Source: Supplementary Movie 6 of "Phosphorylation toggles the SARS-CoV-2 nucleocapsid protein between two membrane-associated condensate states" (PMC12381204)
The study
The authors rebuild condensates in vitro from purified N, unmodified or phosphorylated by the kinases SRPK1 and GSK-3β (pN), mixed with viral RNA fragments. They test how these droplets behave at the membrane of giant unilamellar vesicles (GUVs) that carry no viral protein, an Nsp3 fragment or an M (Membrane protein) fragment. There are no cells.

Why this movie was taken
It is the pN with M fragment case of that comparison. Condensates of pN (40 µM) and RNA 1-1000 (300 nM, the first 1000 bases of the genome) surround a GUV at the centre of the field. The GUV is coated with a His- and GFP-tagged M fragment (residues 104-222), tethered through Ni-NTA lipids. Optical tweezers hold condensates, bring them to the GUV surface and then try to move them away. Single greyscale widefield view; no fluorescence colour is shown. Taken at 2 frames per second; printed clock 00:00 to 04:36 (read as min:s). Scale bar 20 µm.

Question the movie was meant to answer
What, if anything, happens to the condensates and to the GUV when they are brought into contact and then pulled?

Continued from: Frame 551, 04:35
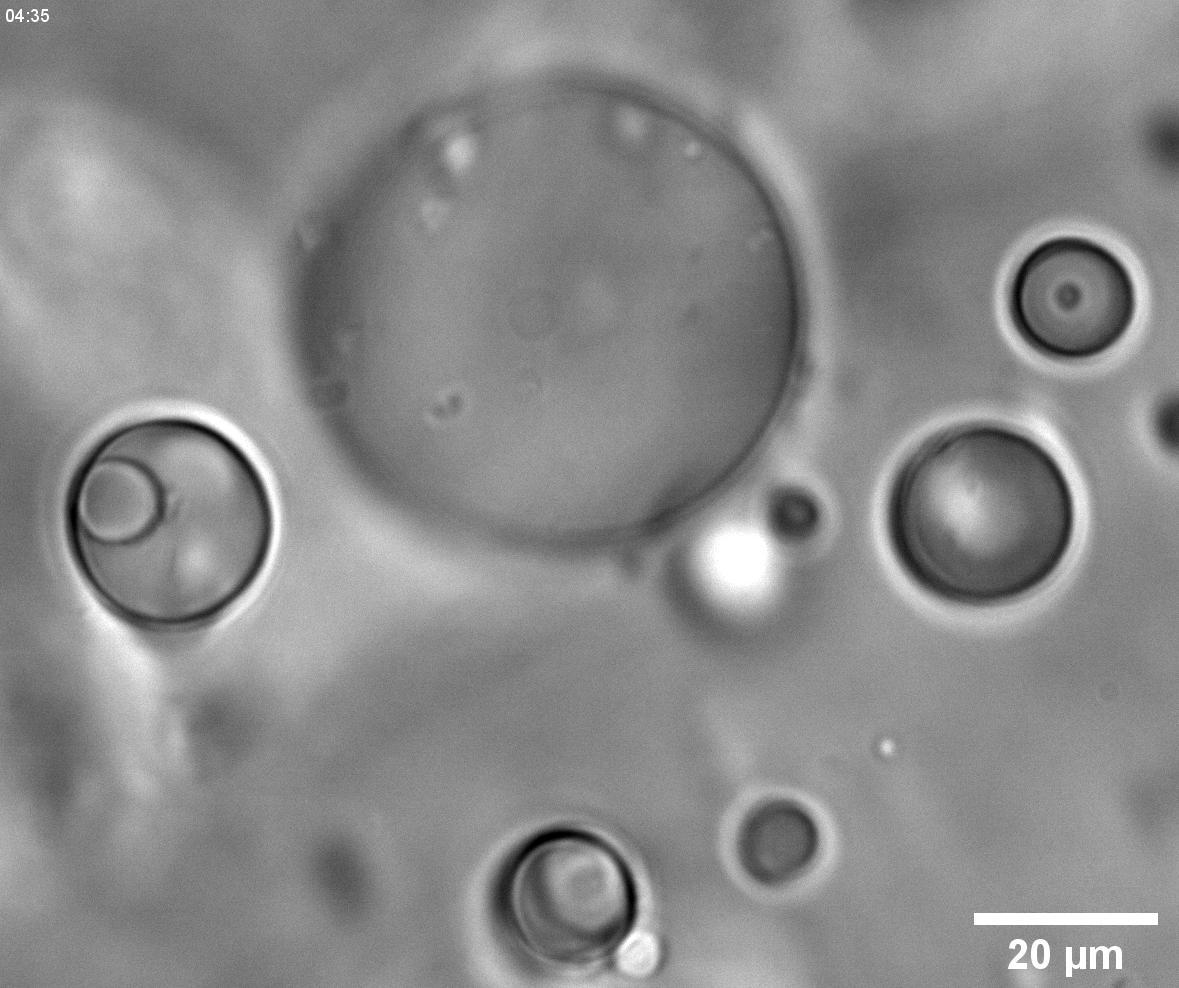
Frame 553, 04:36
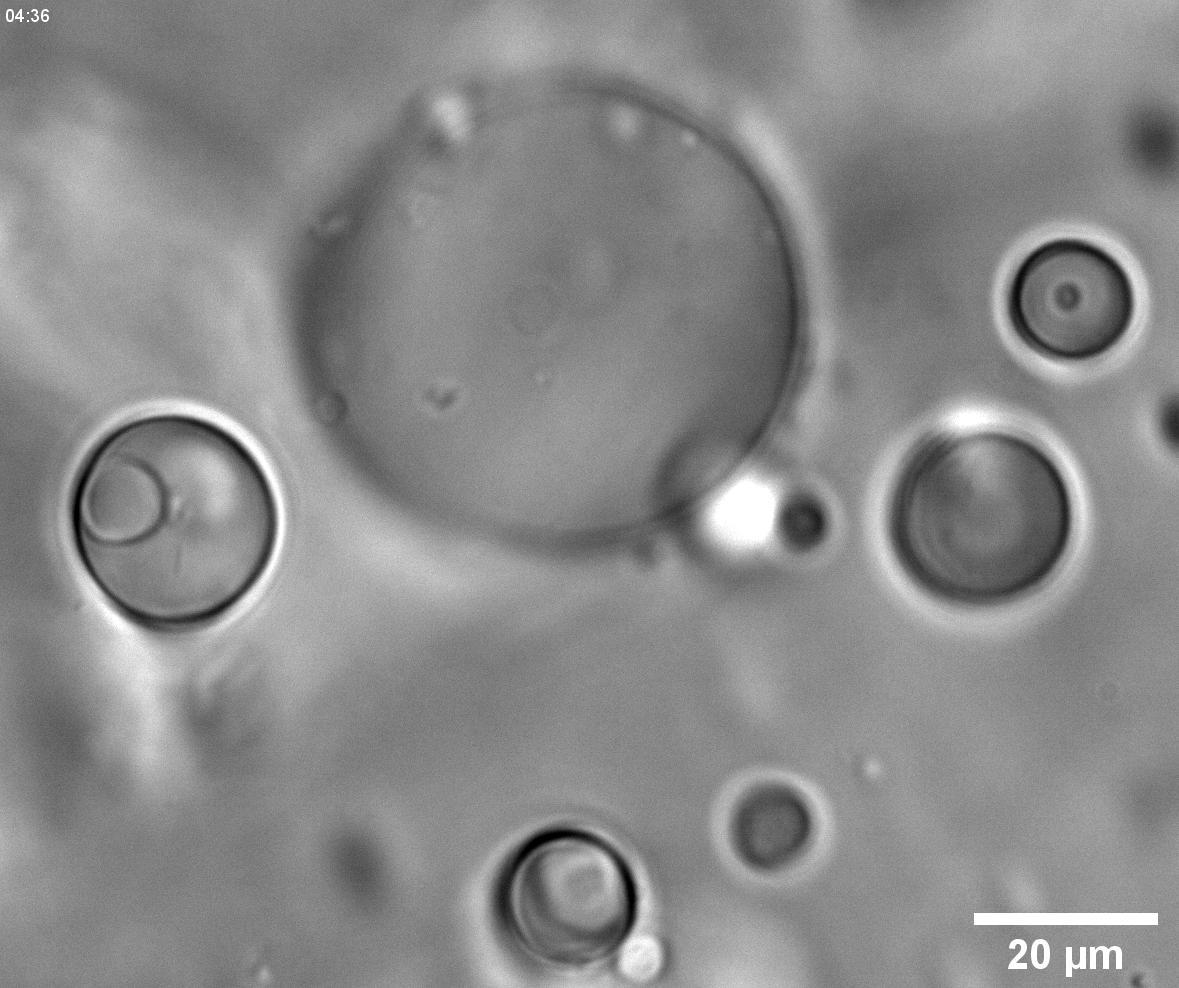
The M-coated GUV and the four pN-RNA condensates pulled from it end the movie apart, with no return to the membrane and no delayed change of shape. A free, defocused droplet drifts about 5 µm in 1 s and now overlaps the lower right rim. Its dark arc reaches into the GUV's outline, but a similar halo surrounded it before it got there, so defocus or overlap in depth explains the arc better than membrane bending. Contact remains possible, but nothing tests it.

The pale patch over the lower right condensate moves toward its upper edge and fades at about the same pace, favouring a droplet passing at another depth over capture. The older composite keeps its sharp inclusion, so internal mixing is still incomplete.

Overall, pN-RNA contacts with this M-coated GUV were reversible, without visible lasting wetting, tethers or remodelling. Weak attachment fits, but its strength, and the part played by phosphorylation, cannot be read from this movie alone.

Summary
This cell-free system models how SARS-CoV-2 N, bound to viral RNA, meets the M protein on membranes. Phosphorylated N (pN) and RNA condense into droplets, and an M fragment tethered to the GUV stands in for M's cytosolic face. Wetting or adhesion would require droplet-membrane attraction to compete with droplet surface tension and membrane tension.

The GUV starts round (00:00). Tweezers, judged by the rapid reversals, bring condensates to its rim from 00:16. The first two come off and return within seconds (00:16-00:28); further releases follow at 01:05, 01:12, 01:18, 01:26 and 01:32. At contact the rim darkens and appears slightly indented, but droplets stay compact. Condensates join each other instead: a stretched pair stays linked at 01:42, its neck widens, and with a captured droplet it forms one body by about 02:38. All four long-held bodies grow by capturing drifting droplets. All then leave: the composite (off by about 03:27, clearly by 03:46), the lower one (03:50), the merged one (by 04:02) and the upper right one (04:16). By 04:36 all four are clear of a GUV still about 57 by 55 µm.

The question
Condensates touch the GUV, for a second or for minutes, then come away whole. They do not spread along the rim, and the vesicle keeps a smooth outline with no visible tether, lasting dent or clear residue. The simplest reading is little or no adhesion. I often wrote "weak attachment", but nothing here requires any. Contact between condensates is firmer than contact with the membrane.

The study's other movies make this informative. pN condensates also come off GUVs without viral protein. Unmodified N condensates stay attached to GUVs carrying the same M fragment, and one is partly wrapped. pN condensates spread over GUVs carrying the Nsp3 fragment. Together these suggest that phosphorylation removes visible N-M wetting without preventing membrane binding in general. Force and M density are not measured here, and weak binding could break unnoticed.

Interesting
1. The composite is assembled at the lower left from several droplets between about 00:23 and 01:51, and a round inclusion about 10 µm wide is seen at 01:51 and again at 04:36. Bodies pulled at 04:16 and 04:23 briefly lengthen and then look compact again, so stacked droplets are a likely cause. An immiscible phase is possible. Confidence that it stays distinct: moderate; cause: low. Test: confocal stacks with labelled pN, RNA and lipid.

2. The merged condensate stays oval at 03:25 but is nearly round at 04:36, after release. High viscosity may slow relaxation, or contact and trap forces may hold the shape. Confidence in fusion: moderate; cause: low. Test: dual-trap fusion of two-colour droplets away from membranes, plus FRAP.

3. Contact zones darken within seconds and clear on release, suggesting elastic membrane indentation, although overlap in depth also fits. Small material also creeps along the rim near the end, perhaps showing membrane fluidity. Confidence: low to moderate. Test: fluorescent lipid imaging, calibrated trap force and controlled vesicle tension.

